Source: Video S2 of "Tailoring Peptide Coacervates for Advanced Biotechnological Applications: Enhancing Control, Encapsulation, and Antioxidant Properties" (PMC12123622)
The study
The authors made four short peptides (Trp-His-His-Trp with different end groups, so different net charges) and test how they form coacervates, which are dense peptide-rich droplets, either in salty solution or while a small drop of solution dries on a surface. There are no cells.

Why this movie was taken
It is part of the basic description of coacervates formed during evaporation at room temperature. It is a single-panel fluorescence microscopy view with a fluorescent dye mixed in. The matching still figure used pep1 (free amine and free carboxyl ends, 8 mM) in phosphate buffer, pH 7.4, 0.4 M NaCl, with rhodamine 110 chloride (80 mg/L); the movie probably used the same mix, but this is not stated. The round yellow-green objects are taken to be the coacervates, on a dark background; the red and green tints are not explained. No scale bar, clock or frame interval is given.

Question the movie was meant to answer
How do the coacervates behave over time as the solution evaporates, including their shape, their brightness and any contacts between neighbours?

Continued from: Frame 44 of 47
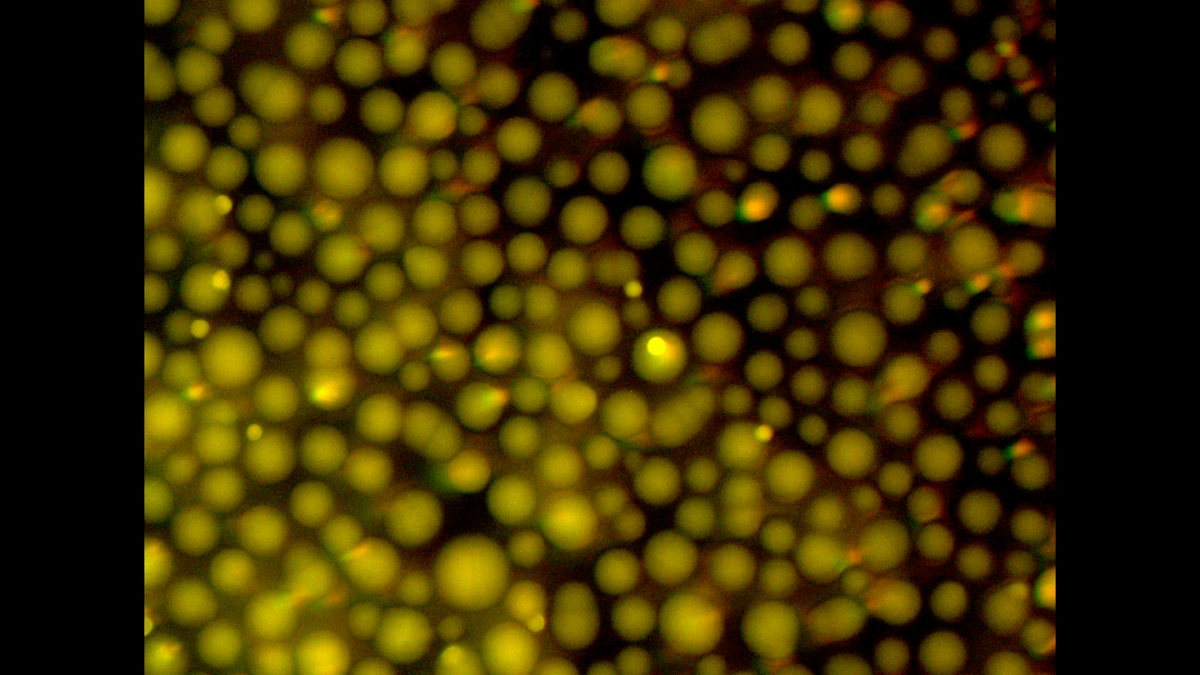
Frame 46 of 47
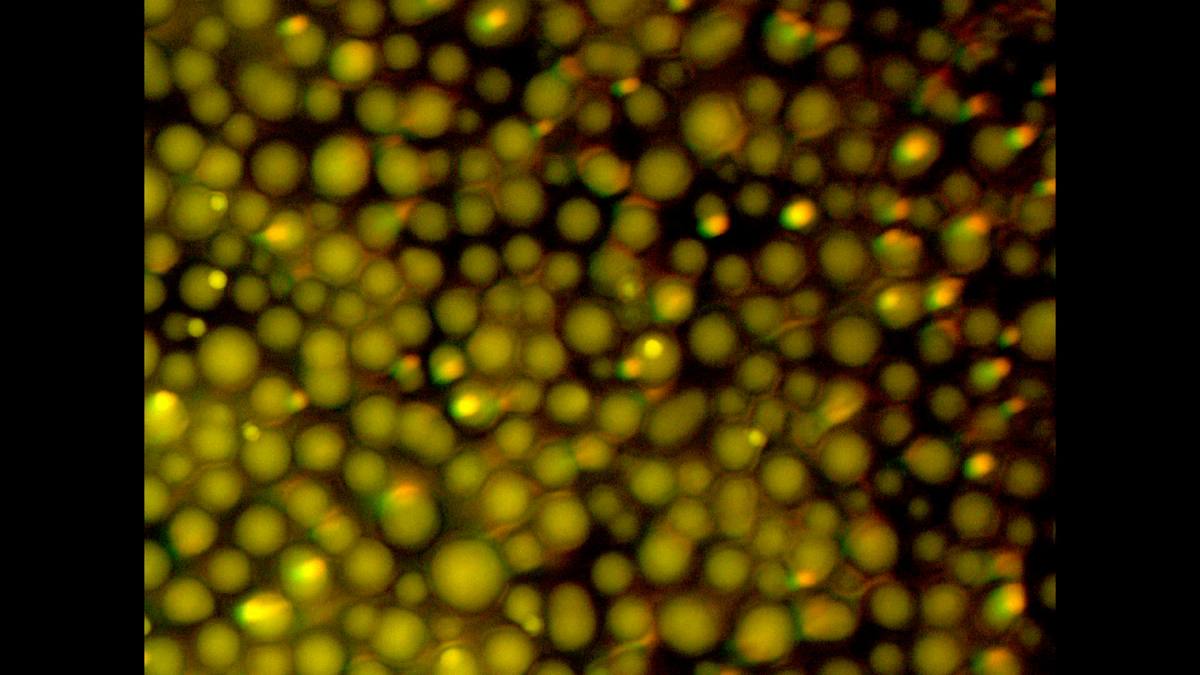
Drying-driven flow is bringing more bright material in from the clearer side, and the coacervates there light up briefly as it passes. Two lit droplets dim as their specks reach the next droplets, one of which becomes almost wholly bright. The central bead gives the clearest contrast: diffuse light crosses its host and leaves as a speck at the hazier rim, while the bead keeps its place. The bead is therefore probably embedded or held at the surface, whereas the other material passes over or under.

The small and larger droplets beside the lower doublet, the upper oval on the hazier side and the former three-droplet row near the centre all look smoother, as draining films and interfacial tension would produce. Several slow beads dim and thin outlines appear among droplets, however, so a focus shift could be hiding the seams. On the hazier side, a departing speck exposes a waisted pair, another contact without secure fusion. Unmerged droplets show no clear growth.

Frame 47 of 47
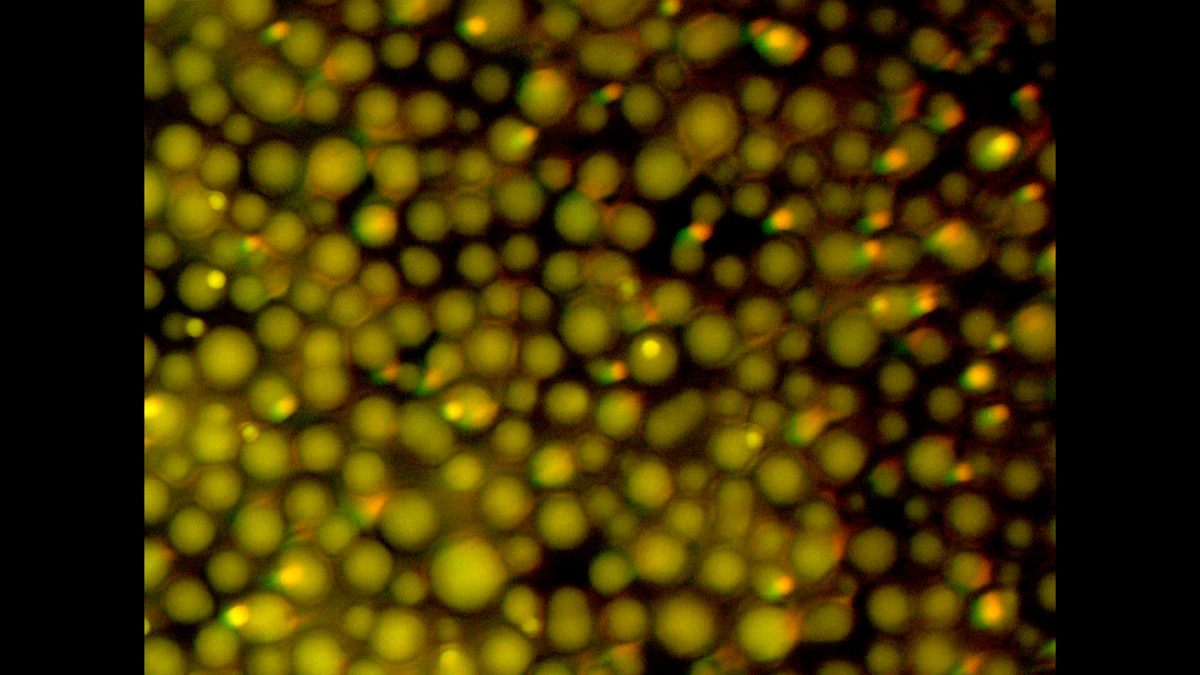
Drying-driven flow moves bright material off its hosts again, and they keep their shape. On the clearer side, the coacervate that had been almost wholly bright is now dim and round, with a speck at its hazier rim; a larger lit neighbour shows the same sequence. Another speck reaches the gap between two coacervates and makes them look bridged, so this is not secure fusion. The central bead keeps its place while the speck beside it moves clear of the host, again separating held from passing material.

Contacts end the movie at different stages. The lower doublet is now a nearly circular single body, whereas the small and larger droplets beside it still show two lobes, and the three-droplet row near the centre remains a narrow capsule.

At the movie's end, most coacervates are still round and separate, with no clear growth or lasting brightening. Completed pairs show that coalescence can run to a round droplet, but film drainage or adhesion probably slows it at other contacts. Drying is incomplete, so any later loss of shape remains untested.

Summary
Short Trp-His-His-Trp peptides, probably pep1, have already separated into dense, dye-enriched coacervates in a salty, peptide-poor liquid by frame 1. Trp stacking, cation-π contacts and hydrogen bonding probably hold the dense phase together, while interfacial tension keeps it round.

Coacervates coalesce like viscous liquids. Pairs that touch by about frames 1 to 5 form waisted doublets, then ovals, and several are nearly round by frames 18 to 21; pairs that meet at frames 11 and 25 do the same within roughly a dozen frames. Other contacts are slower: the lower doublet takes most of the movie to round, and some pairs and rows keep seams through frame 47. Small bright beads at droplet rims dim and are absorbed (frames 13–18, 19–26 and 27–44).

Throughout, coacervates drift toward the hazier side, fastest on the clearer side, while bright specks move the same way several times faster. Hosts light up as specks pass, then dim, but some specks slow to a host's pace and stay. Most coacervates remain round and separate at frame 47. Real times are unknown.

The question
The movie answers this partly. Shape is clearest: unmerged coacervates stay round throughout, and their size changes by only a few per cent. Lasting departures from a circle occur at contacts, where mergers run from doublet to oval to near-circle (frames 3–18, 11–23 and 25–41). Touching does not always lead to rapid fusion, as seamed pairs and rows in frames 31–47 show.

Brightness changes are mostly local and reversible as material passes (frames 30, 36, 44, 47). Droplets measured in the same part of the field show no lasting rise, so nothing here reports progressive dye uptake. Focus is reset several times (frames 5, 13, 21, 31 and 39–40) and the whole field dims slightly at frames 37–38, so small brightness changes and reappearing seams should not be over-read. The movie ends before drying is complete and has no timescale, scale bar or non-evaporating control.

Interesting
1. Some contacts keep seams for many frames while others round up. Slow film drainage, adhesion or increasingly viscous peptide could resist fusion. I am confident contacts differ, but unsure why. Confocal stacks, FRAP across a seam and optical-tweezer fusion at different salt concentrations would test this.

2. The drift is graded: coacervates are squeezed together along the flow by about 0.3% per frame but spread sideways almost as fast, so overall crowding barely rises even as neighbours are pushed into contact. The paper reports that coacervates collect at the perimeter of a drying drop and grow larger toward it, so the hazier side probably lies toward that edge. In other drying emulsions, coalescence also starts at the drop's edge (PMC7483418). I am sure of the motion, less sure of its cause. Tracer beads at several depths, with a sealed, humid control, would separate evaporation from other flow.

3. Specks and rim beads are probably the same kind of body at different stages. A speck crosses other coacervates at a steady 11 to 13 pixels per frame, then slows from about frame 38 to its host's 3 and stays as the central bead; two rim beads also arrived as specks before they dimmed and merged. Specks may be small dense droplets carried in faster liquid at another height, peptide aggregates or dye particles. Capture is well supported, and absorption of some argues that those are liquid; their composition is unknown. Brighter specks also become more numerous late. Dye-only and peptide-only controls, Raman microscopy and z-stacks would distinguish these.

